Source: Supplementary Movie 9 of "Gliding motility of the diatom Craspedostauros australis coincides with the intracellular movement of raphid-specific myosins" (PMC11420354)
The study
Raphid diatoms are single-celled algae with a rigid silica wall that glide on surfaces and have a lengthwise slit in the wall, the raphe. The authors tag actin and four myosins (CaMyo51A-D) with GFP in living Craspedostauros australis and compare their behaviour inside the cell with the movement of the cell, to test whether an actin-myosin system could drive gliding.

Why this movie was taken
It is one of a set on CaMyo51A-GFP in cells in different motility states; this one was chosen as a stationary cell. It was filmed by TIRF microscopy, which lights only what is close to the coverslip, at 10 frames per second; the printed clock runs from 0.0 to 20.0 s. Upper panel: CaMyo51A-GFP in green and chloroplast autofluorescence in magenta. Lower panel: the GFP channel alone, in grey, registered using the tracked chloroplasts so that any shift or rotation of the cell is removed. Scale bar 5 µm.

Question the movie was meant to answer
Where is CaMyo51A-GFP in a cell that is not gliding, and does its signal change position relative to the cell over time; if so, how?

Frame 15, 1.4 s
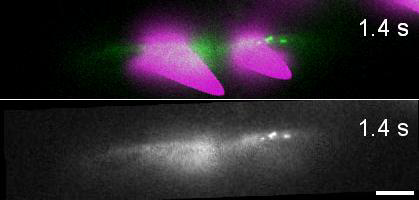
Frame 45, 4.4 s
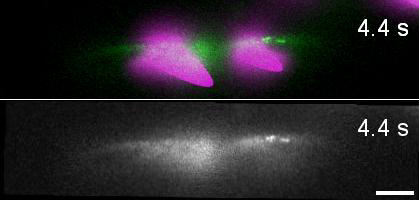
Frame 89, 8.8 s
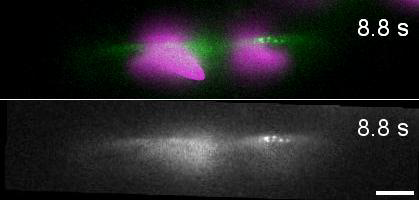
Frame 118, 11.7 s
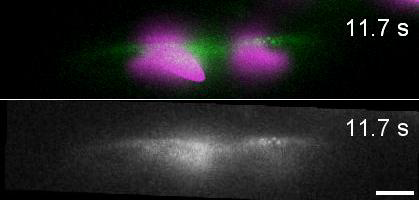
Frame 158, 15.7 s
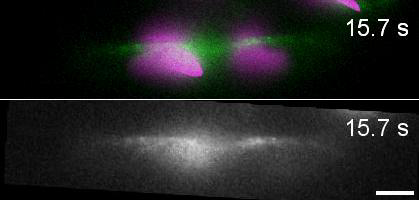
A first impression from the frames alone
Moving clusters shed a fixed residue and later clusters stop beside it, suggesting discrete holding sites. The merged pair elongates and leaves a spot that stays within about 0.1 µm from 4.4 to 20 s. A poleward cluster then creeps up and halts about 0.6 µm from it near 13-14 s, and a third faint spot appearing near 16 s also holds station. Movers and non-movers less than a micrometre apart argue against uniform flow of the actin bundle. Probably some motors are tethered at fixed places on the membrane, raphe or wall, or at adhesive contacts with the substrate, and passing clusters load or unload there.

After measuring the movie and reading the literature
Myosin spots park while close neighbours keep moving
In one resting diatom, spots of one myosin creep along the slit in the cell wall and some stop for seconds while others less than a micrometre away keep going, but the movie does not show that they stop at special fixed sites.

The claim fails first where it matters most: nothing shows special holding sites. In 3 of 3 movies tested, no pause fell where another spot had paused before. That test is weak, since closely spaced sites would be missed. Tests that would decide, such as minutes-long mapping, FRAP, cargo or actin labels and actin disruption, cannot be run on these files.

CaMyo51A is a diatom myosin that forms bright spots along the raphe in resting cells. In this one cell the contrast in motion is real. One spot stays within about 0.05 µm (sd, raw panel) from 4.5 to 20 s, or 0.08-0.10 µm in the registered panel. Meanwhile a leading spot creeps inward at 0.09 µm/s and another comes from the pole at 0.12-0.18 µm/s, slowing almost to a halt beside it at 12.5-15 s. In 4 of 6 parked segments (3 of 6 registered) a mover lay within 1 µm. Raw and registered distances agree, so imperfect registration does not explain it.

This close contrast hardly repeats: 1 of 8 parked segments in Movie 7 and 0 of 12 in Movie 8. Both movies do contain parked spots and moving spots.

Shedding is not established. The parked spot was itself a mover, sliding 0.59 µm before it stopped. Yet a third spot is needed by 0.9 s, and the parked spot dimmed by about 40% at 3.3-5.1 s, so a split remains possible. Nor are halts always lasting: another spot waited about 6 s and left at 0.26 µm/s, and the late neighbour, after a 2-s tracking gap, drifted slowly back. Stopping near another spot means little, since 81% of places in this arm lie within 0.6 µm of one.

In Movie 8 one spot kept its place in the cell for 14 s while the chloroplasts moved about 3.7 µm, which argues against attachment to the glass for that spot.

The best explanation is independent stop-and-go motion on a track that is not flowing (inferred, 65%). The paper already reports no net actin movement and shows it in a stationary cell. Fixed sites keep about 15%; the closely spaced docking version, 12%.

Supplementary Fig. 10c already plots these traces, and the text describes slow independent runs off the centreline. Plant myosin XI accompanies vesicles as they halt at the membrane. What is left is a small measured addition: parked and moving spots side by side, mostly in one cell.

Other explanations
1. Fixed holding sites on membrane, raphe or wall. Needed test: pauses recur at the same place more than by chance. Run: 0 recurrent pairs within 0.26 µm in each of 3 movies (chance 1.2, 0.6, 0.9), so it came out without support, but it is weak: a related simulation of 8 stops had 78% power for 2 µm spacing and 6% for 0.66 µm. For: a 15-s hold within 0.05 µm with a later spot stopping beside it. That stop carries little weight: 81% of positions in the arm lie within 0.6 µm of some other spot. 15%.

2. Adhesive contact with the glass. Against: one Movie 8 spot holds in the cell frame for 14 s (sd 0.05 µm) while the chloroplasts move about 3.7 µm across the field; one spot in one cell. Cannot be separated in Movie 9. 4%.

3. Docked secretory vesicle, as with plant myosin XI. Fits seconds-long halts; no cargo marker; overlaps with 1.

4. Inert aggregate. Against: the spot moved before parking. For: it does not restart in 15 s. 10%.

5. Registration, tilt or focus. Chloroplast outlines change and registration adds jitter. Against: raw and registered spot-to-spot distances agree. Rejected for relative motion. Brightness is unusable: the arm dims near 13-15 s and partly recovers. 3%.

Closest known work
Nearest: PMC11420354 (source, opened). Same movie and kymograph, same independent slow runs. Left as new: the measured coexistence of parked and moving spots, mainly in one cell, and the parked spot's earlier motion.

PMC8745698 (opened): plant cellulose-synthase vesicles stop at the membrane for 60-90 s, with myosin XIK for the first 3-9 s. Same: seconds-long halt of a myosin-associated spot. Differs: plant cortex, labelled cargo, myosin leaves.

PMC13056149 (opened, passages): C. australis contact with the glass by interference reflection; no tagged myosin in the passages read.

PMC6209431 (abstract opening only): myosin V as a vesicle tether at synapses.

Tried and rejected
Recurrence of pause sites: none in 3 movies, low power. Stop beside the parked spot as evidence: expected by chance. Anchoring to the glass: against it in one Movie 8 spot. My first reading that shedding was excluded: withdrawn, because a third spot and early dimming leave splitting possible. My first claim that the close contrast repeats in both other movies: corrected to one. Cell travel of 5.6 µm covered the whole of Movie 8; 3.7 µm during the hold. First tracking pass picked wrong spots; replaced by linked tracks. Intensity exchange: not interpretable.

